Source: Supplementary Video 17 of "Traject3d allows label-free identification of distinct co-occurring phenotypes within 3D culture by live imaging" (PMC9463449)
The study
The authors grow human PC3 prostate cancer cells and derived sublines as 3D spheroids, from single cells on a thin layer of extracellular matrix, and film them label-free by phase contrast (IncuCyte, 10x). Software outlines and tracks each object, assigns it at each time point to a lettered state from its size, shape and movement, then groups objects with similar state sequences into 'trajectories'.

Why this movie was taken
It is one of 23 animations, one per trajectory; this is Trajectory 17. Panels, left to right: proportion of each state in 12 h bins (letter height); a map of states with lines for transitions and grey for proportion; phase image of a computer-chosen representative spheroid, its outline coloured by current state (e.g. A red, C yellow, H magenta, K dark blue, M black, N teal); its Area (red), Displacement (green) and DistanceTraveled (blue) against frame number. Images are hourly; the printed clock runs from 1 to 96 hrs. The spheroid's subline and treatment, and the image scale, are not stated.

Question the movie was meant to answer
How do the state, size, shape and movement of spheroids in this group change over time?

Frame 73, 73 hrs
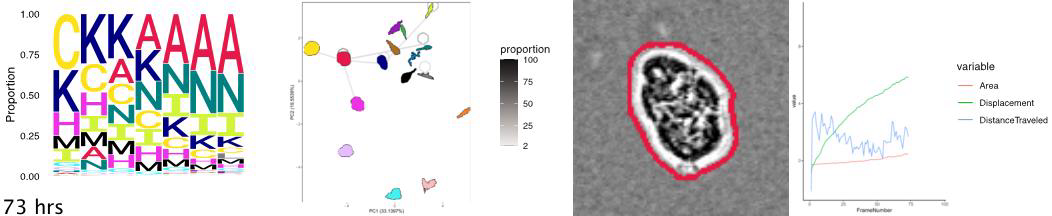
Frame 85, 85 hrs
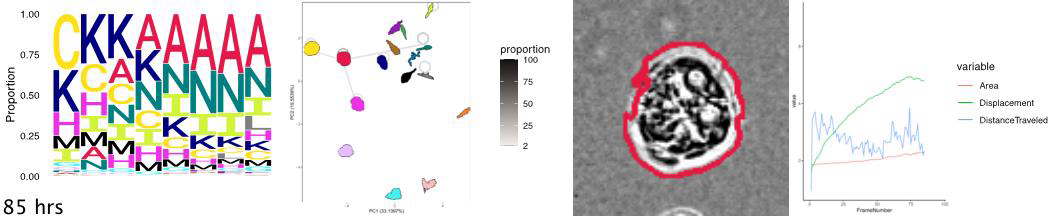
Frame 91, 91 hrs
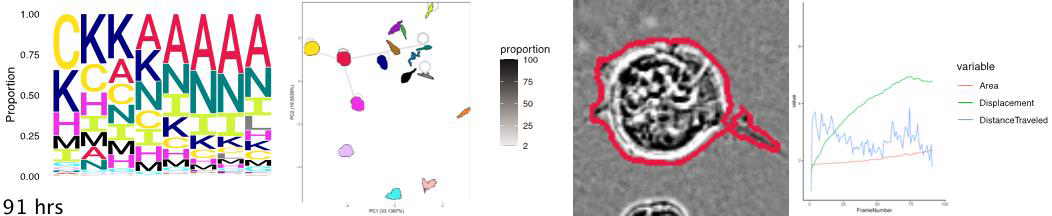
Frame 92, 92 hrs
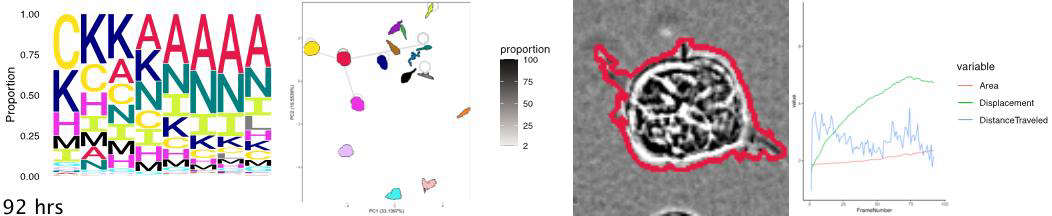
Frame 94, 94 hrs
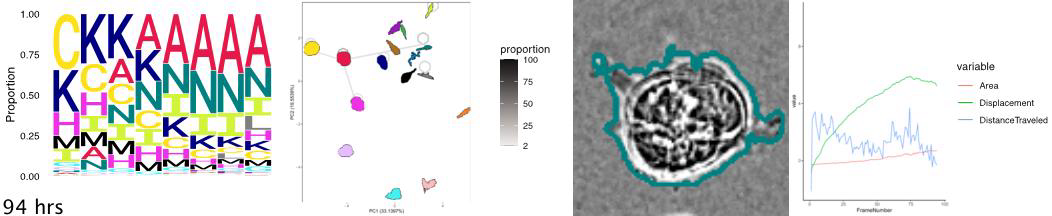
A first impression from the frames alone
Late protrusions recur on the same flank for many hours. Seen: the outline or halo is pointed on this side at 68 and 74 h, dark spikes stand on or near it at 79 h, a projection is there at 87 h, a stub at 90 h, a spindle at 91-92 h, a blunt fringe at 93 h, a curved extension at 94 h and forked projections at 96 h. Individual protrusions last about an hour or two, but the site persists for at least about 17 h. Inference: a particular cell, a weak place in the outer layer, or a local matrix feature may specify the site, a possible early invasion origin. This persistence despite rapid turnover is not drawn out in the notes.

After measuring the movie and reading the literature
Late protrusions hold two opposite fixed sites
In the last ten hours of film, one prostate cancer cell ball puts out arms repeatedly from two opposite places rather than from one side, and the claimed earlier history of one of those places (68-79 h) does not hold when every hour is measured.

What cannot be tested comes first: with hourly phase images of one unlabelled spheroid, neither the cell nor the matrix account of a fixed protrusion site can be decided. And the claimed duration came out wrong.

The first reader proposed that short-lived protrusions recur on one flank for at least 17 h. I scored every hour from 60 to 96 h by angle around the body, leaving out a bright background speck that snags the outline.

The late part is real. Dark processes stand outside the halo at the lower right in 8 of the last 10 hours, within 29 degrees, reaching about 46 um at 91 h. It is not the only site. A second set leaves the opposite, upper-left side in 9 of the same 10 hours, within 11 degrees. Each site alone beats random directions, even when 3 h blocks are kept together. Left and top arms appear too, and by 96 h the ball is many-armed.

The early part fails. Across 68-86 h the lower-right direction ranks 39th to 47th of 72, depending on window width, and the angles do not differ from random. Only 79 h has a convincing event there, followed by seven empty hours. The 68 and 74 h bumps are pale and sit higher. The supported persistence is about 10 h, at two sites.

The registered background shows no dark feature at either place beforehand. Interior texture keeps its angle within 30 degrees in only 10 of 36 hourly pairs, against 32 of 36 in movie 18. That would fit sites anchored outside a churning interior, but correlations are weak in both movies and edge cells may not follow the middle. In movie 10, one of three comparable movies, an edge cell points left, is not seen for two hours, and a spindle then stands at the same place. No opened movie repeats the opposite pair.

The paper prints this spheroid at 12 h steps in Fig. 6g and Supplementary Fig. 11B, with the armed outline at 96 h, but I found no analysis of direction. Long spheroid protrusions with hourly turnover (PMC10605924) and cohorts that retract and re-extend along conditioned matrix (PMC4499882) are already known. My commitment: ordinary invasion onset at two favoured places, 0.8; matrix or adhesion anchoring 0.4; one leader cell per site 0.35; these overlap. What is new is only a small angle record from one spheroid.

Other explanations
1) One leader cell at each site: for, movie 10 shows an edge cell at one place and the upper-left angles span only 11 deg; even in movie 10 identity across the 89-90 h gap is assumed; cells cannot be followed in movie 17; 0.35.
2) Whole-body stretch axis, giving opposite poles: the sites are about 170 deg apart; against, left and top protrusions as well; 0.2.
3) Pre-existing debris or fibre as cue: no dark feature at either site; one bright speck (about 22,60 px) lies beyond the body on the upper-left line; phase contrast cannot exclude fine fibres; 0.1.
4) Neighbour below attracts protrusions: neither site points straight down; 0.05.
Rivals to the observation itself: outline artefact is rejected for 87-96 h (dark processes outside the halo), accepted for the tags at 71 and 81 h and likely at 61-63 h. Random direction is rejected for 87-96 h, not for 68-86 h.

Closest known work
Nearest, PMC10605924 (opened at passages): cancer spheroids put 30-100 um protrusions through basement membrane that extend and retract at about 21-25 um per hour, followed by new ones. Same: length range and hourly turnover. Differs: MDA-MB-231BO and similar spheroids in collagen.
PMC4499882 (opened at passages): invading cohorts alternate extension and retraction and condition the matrix for further extension. Same: a persistent place despite retraction. Differs: multicellular cohorts in collagen.
PMC3554680 (opened at one passage): PC3 clusters in Matrigel, N-cadherin limits protrusion to leader cells.
PMC11053316 (opened at passages): colorectal spheroid protrusions; no site persistence found.
PMC13768457 (not opened): abstract says spatial organisation influences invasion pattern.
Left as new: only the hour-by-hour angle record of two opposite sites in one PC3-type spheroid. The search was small (6 queries).

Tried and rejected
One-flank persistence from 68 h: rejected by the full angular record and four window widths. Measuring body rotation from polar texture: recovers imposed rotations, but real hourly correlations are weak in movies 17 and 18, so no rotation angle is claimed. Background averaging for debris: no dark feature at either site, limited by phase contrast; no planted-feature control was run, though it does show two bright specks. Site statistics for movies 16 and 21: not attempted, objects elongated or merged.

